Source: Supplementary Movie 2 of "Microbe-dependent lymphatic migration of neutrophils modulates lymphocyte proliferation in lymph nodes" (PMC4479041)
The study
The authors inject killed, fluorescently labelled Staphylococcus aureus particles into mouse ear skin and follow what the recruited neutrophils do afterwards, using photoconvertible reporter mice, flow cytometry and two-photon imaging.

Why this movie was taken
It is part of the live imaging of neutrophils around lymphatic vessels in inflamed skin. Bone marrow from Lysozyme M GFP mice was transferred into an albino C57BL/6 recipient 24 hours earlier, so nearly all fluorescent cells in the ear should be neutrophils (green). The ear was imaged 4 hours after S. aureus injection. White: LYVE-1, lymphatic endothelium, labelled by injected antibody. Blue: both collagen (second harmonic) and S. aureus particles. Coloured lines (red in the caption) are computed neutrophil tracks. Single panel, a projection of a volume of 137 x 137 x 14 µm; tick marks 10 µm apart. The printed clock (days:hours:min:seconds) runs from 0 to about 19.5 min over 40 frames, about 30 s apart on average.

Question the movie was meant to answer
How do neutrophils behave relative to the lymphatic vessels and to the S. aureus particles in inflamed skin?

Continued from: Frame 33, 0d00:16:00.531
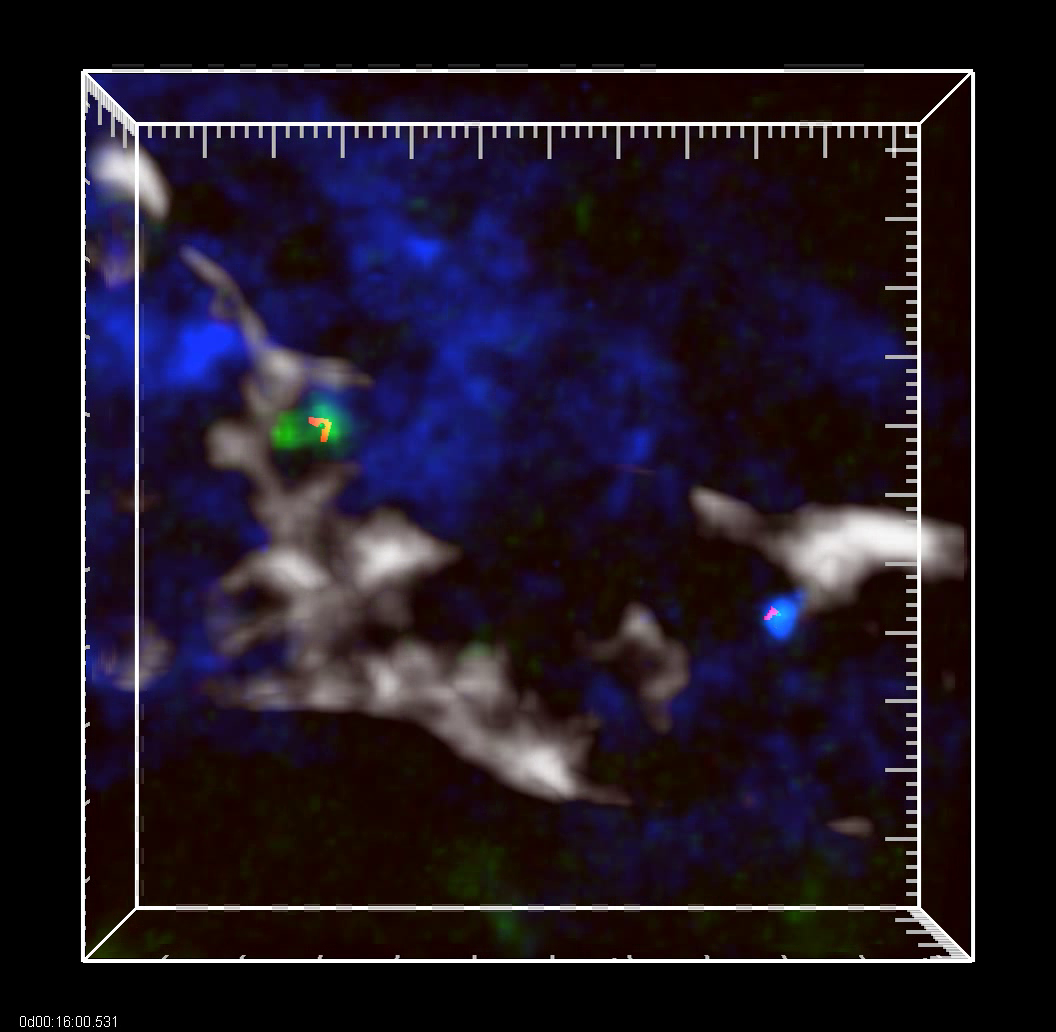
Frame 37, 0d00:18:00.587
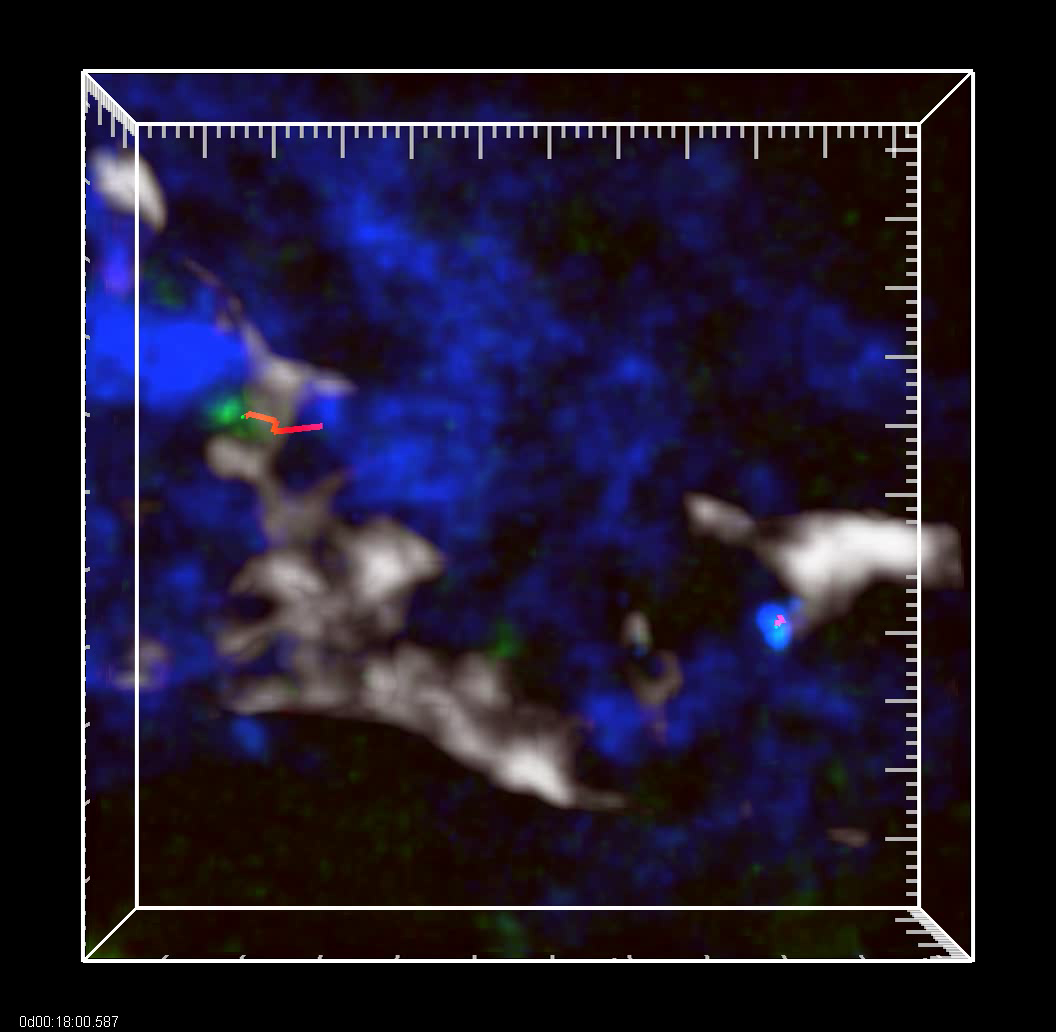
The neutrophil breaks its stalemate and crosses the LYVE-1-positive wall of the pocket, apparently squeezing between two brighter endothelial patches. By 16:30 GFP lies on both sides, with little in between. This dumbbell shape suggests a narrow passage, with a front pushed through before the rear, although a second cell already outside could look the same. GFP still straddles the wall at 17:00, then most of it shifts to the far side by 17:30 and gathers into a compact spot at 18:00, leaving faint signal over the wall. The bulk therefore crosses in about 90 seconds, probably through a loose endothelial junction with myosin squeezing the rear forward. That is quick: neutrophils took about 4.5 min to cross lymphatic endothelium in inflamed cremaster muscle (PMC5347029). The wall-side lobe at 16:00 was likely the future front, so the pocket was not a true dead end.

The cell moves outward from the outline seen at 0:00, so if the pocket is lumen this is an exit; if it is a fold outside, it could be entry. Total GFP drops sharply as it crosses, so passage over the wall at another depth also remains possible.

The collagen/S. aureus patch stays in the pocket, further weakening uptake. The original cluster stays in place, while a bright speck, probably particles, shows at 16:30 about 16 µm away beside an inner LYVE-1 patch. Another faint GFP-positive cell, probably a neutrophil, appears beside the narrow branch at 16:30 and moves toward the pocket as it fades.

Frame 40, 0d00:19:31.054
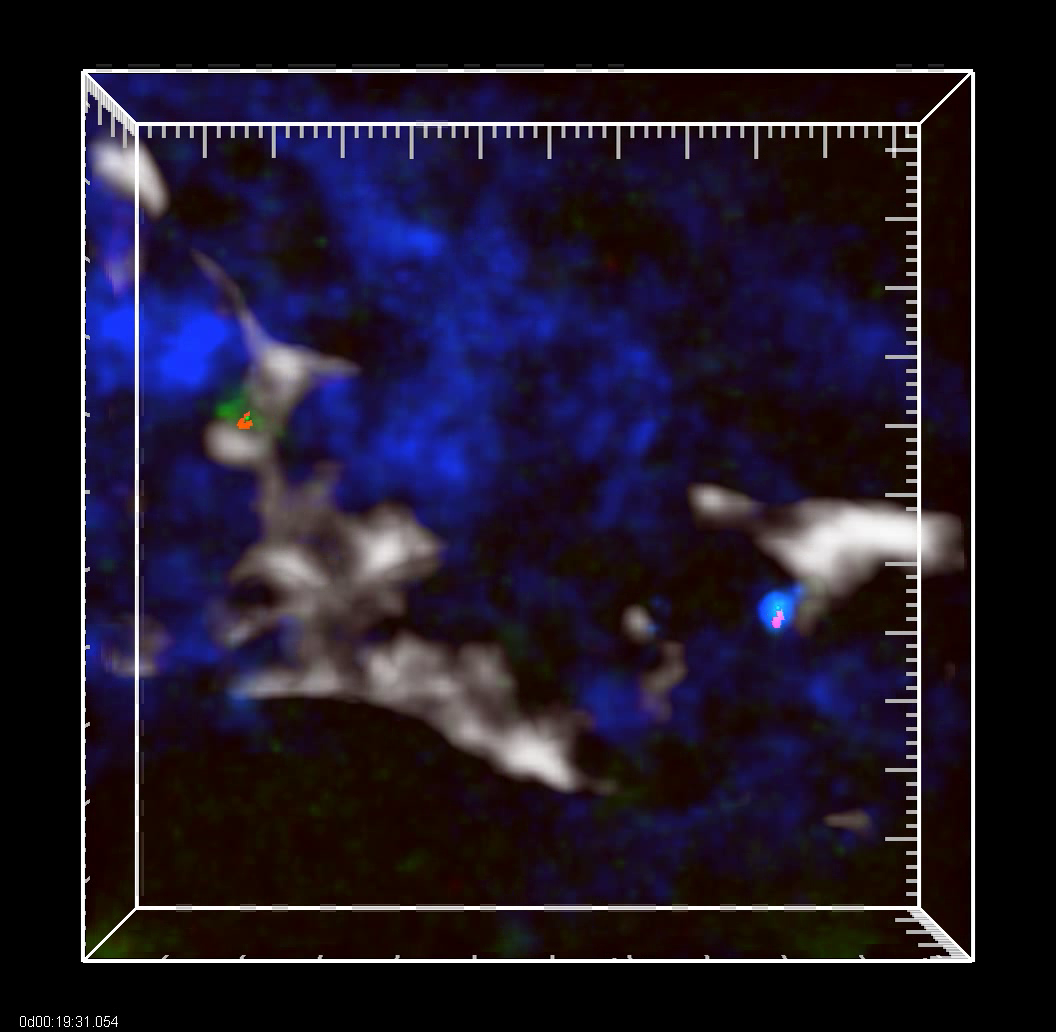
The neutrophil stalls against the far side of the wall instead of moving off into the tissue. Its compact outer spot loosens by 18:30 and spreads into the notch between the two LYVE-1-positive patches. It stays there, dim and irregular, through 19:30, with nearly all detectable GFP on the far side or in the gap and only a trace toward the pocket. Its tracked centre shifts only a few micrometres. The body has therefore passed the wall in projection but has not let go of it: integrin adhesion to the endothelium, a rear still held in a tight junction-sized opening or the dense collagen just outside could each hold it. GFP lying over LYVE-1 signal is hard to see, so a trapped rear could be missed, and a path at another depth remains possible. The movie therefore ends without proof of entry or exit.

The S. aureus cluster stays rounded and nearly stationary. It also overlaps GFP-channel signal and carries its own computed track, which could mean a sessile neutrophil holding particles. Small isolated specks, with no visible cell around them, show a similar mixture of the two channels, so emission from the particles themselves is the simpler explanation. No separate GFP-positive cell joins the cluster.

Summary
Initial lymphatics have a thin, discontinuous endothelial wall that leukocytes can enter, and neutrophils crawl by extending an actin-rich front and contracting the rear. Here one LysM-GFP neutrophil ends roughly 75 µm from its start. It lingers at the interrupted end of the LYVE-1 outline until about 1:30, then crosses the vessel's width by 5:00, peaking near 20 µm/min. It turns along the vessel at about 8–10 µm/min and enters a LYVE-1-lined pocket by 9:00. It then changes from directional travel to local searching, reversing around 11:00 and 13:00 and dividing into two lobes by 16:00. Between 16:30 and 18:00 most of its GFP shifts across the projected pocket wall, and it stays pressed against the far side until 19:31. These changes of shape and direction favour active crawling over carriage by lymph. One S. aureus cluster changes from branched to rounded by 5:00 and stays near its place, while small specks, probably particles, come and go up to about 16 µm away. The cluster overlaps GFP-channel signal, but isolated specks do too, so particle emission is likelier than a neutrophil holding it.

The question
This movie answers partly. One neutrophil stays closely associated with a lymphatic for nearly 20 minutes, crossing its projected width (2:30–5:00), following its axis (5:00–9:00), reversing in a pocket (9:00–16:00) and passing the projected wall (16:30–18:00). This fits intraluminal crawling, as does the companion movie, where a neutrophil stops and turns back and forth inside an intact LYVE-1 outline. In inflamed cremaster muscle, neutrophils crawl on lymphatic endothelium through ICAM-1 and Mac-1 at about 4–6 µm/min (PMC5347029), slower than this cell's directed phase. Still, the projection does not establish position inside the lumen, entry or exit. The neutrophil starts about 10 µm from the S. aureus cluster and moves away, ending roughly 80 µm from it, so it was not homing on that cluster. Transport of particles by it is not shown, although the same group reports neutrophils carrying labelled bacteria in lymphatics (PMC8393351). A few fainter GFP-positive cells appear, one probably sessile within the outline and another in the tissue outside, but one well-followed cell cannot represent the population.

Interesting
First, the neutrophil switches from fast travel to confined reversals in the pocket. It may have lost a gradient, met a physical barrier or found a local adhesive or chemokine niche. The switch is clear, the cause is not; the reversals in the companion movie suggest that turning needs no dead end. Tracking many cells in 3D while blocking integrins or chemokine receptors and mapping endothelial chemokines would test this.

Second, the neutrophil takes a dumbbell-like shape across the wall between LYVE-1 patches at 16:30–17:00, then stalls on the far side. A tight junction opening, a stiff nucleus or adhesion could hold it. I am confident most of its GFP passes the projected wall, but not that the cell penetrates it. Junctional VE-cadherin, a nuclear label and orthogonal sections would decide.

Third, LYVE-1 signal fades along much of one wall by 11:30 while a neighbouring segment stays bright. Bleaching probably contributes, since LYVE-1 also dims steadily in the companion movie on an unchanged outline. Depth drift probably adds the unevenness, since the outline shifts and the collagen pattern changes; saturation may hide loss in the bright segment, and antibody internalisation or LYVE-1 shedding are possible. I am confident of the loss, not of a biological cause. A Prox1 reporter, deeper stacks and uninflamed controls would separate these.

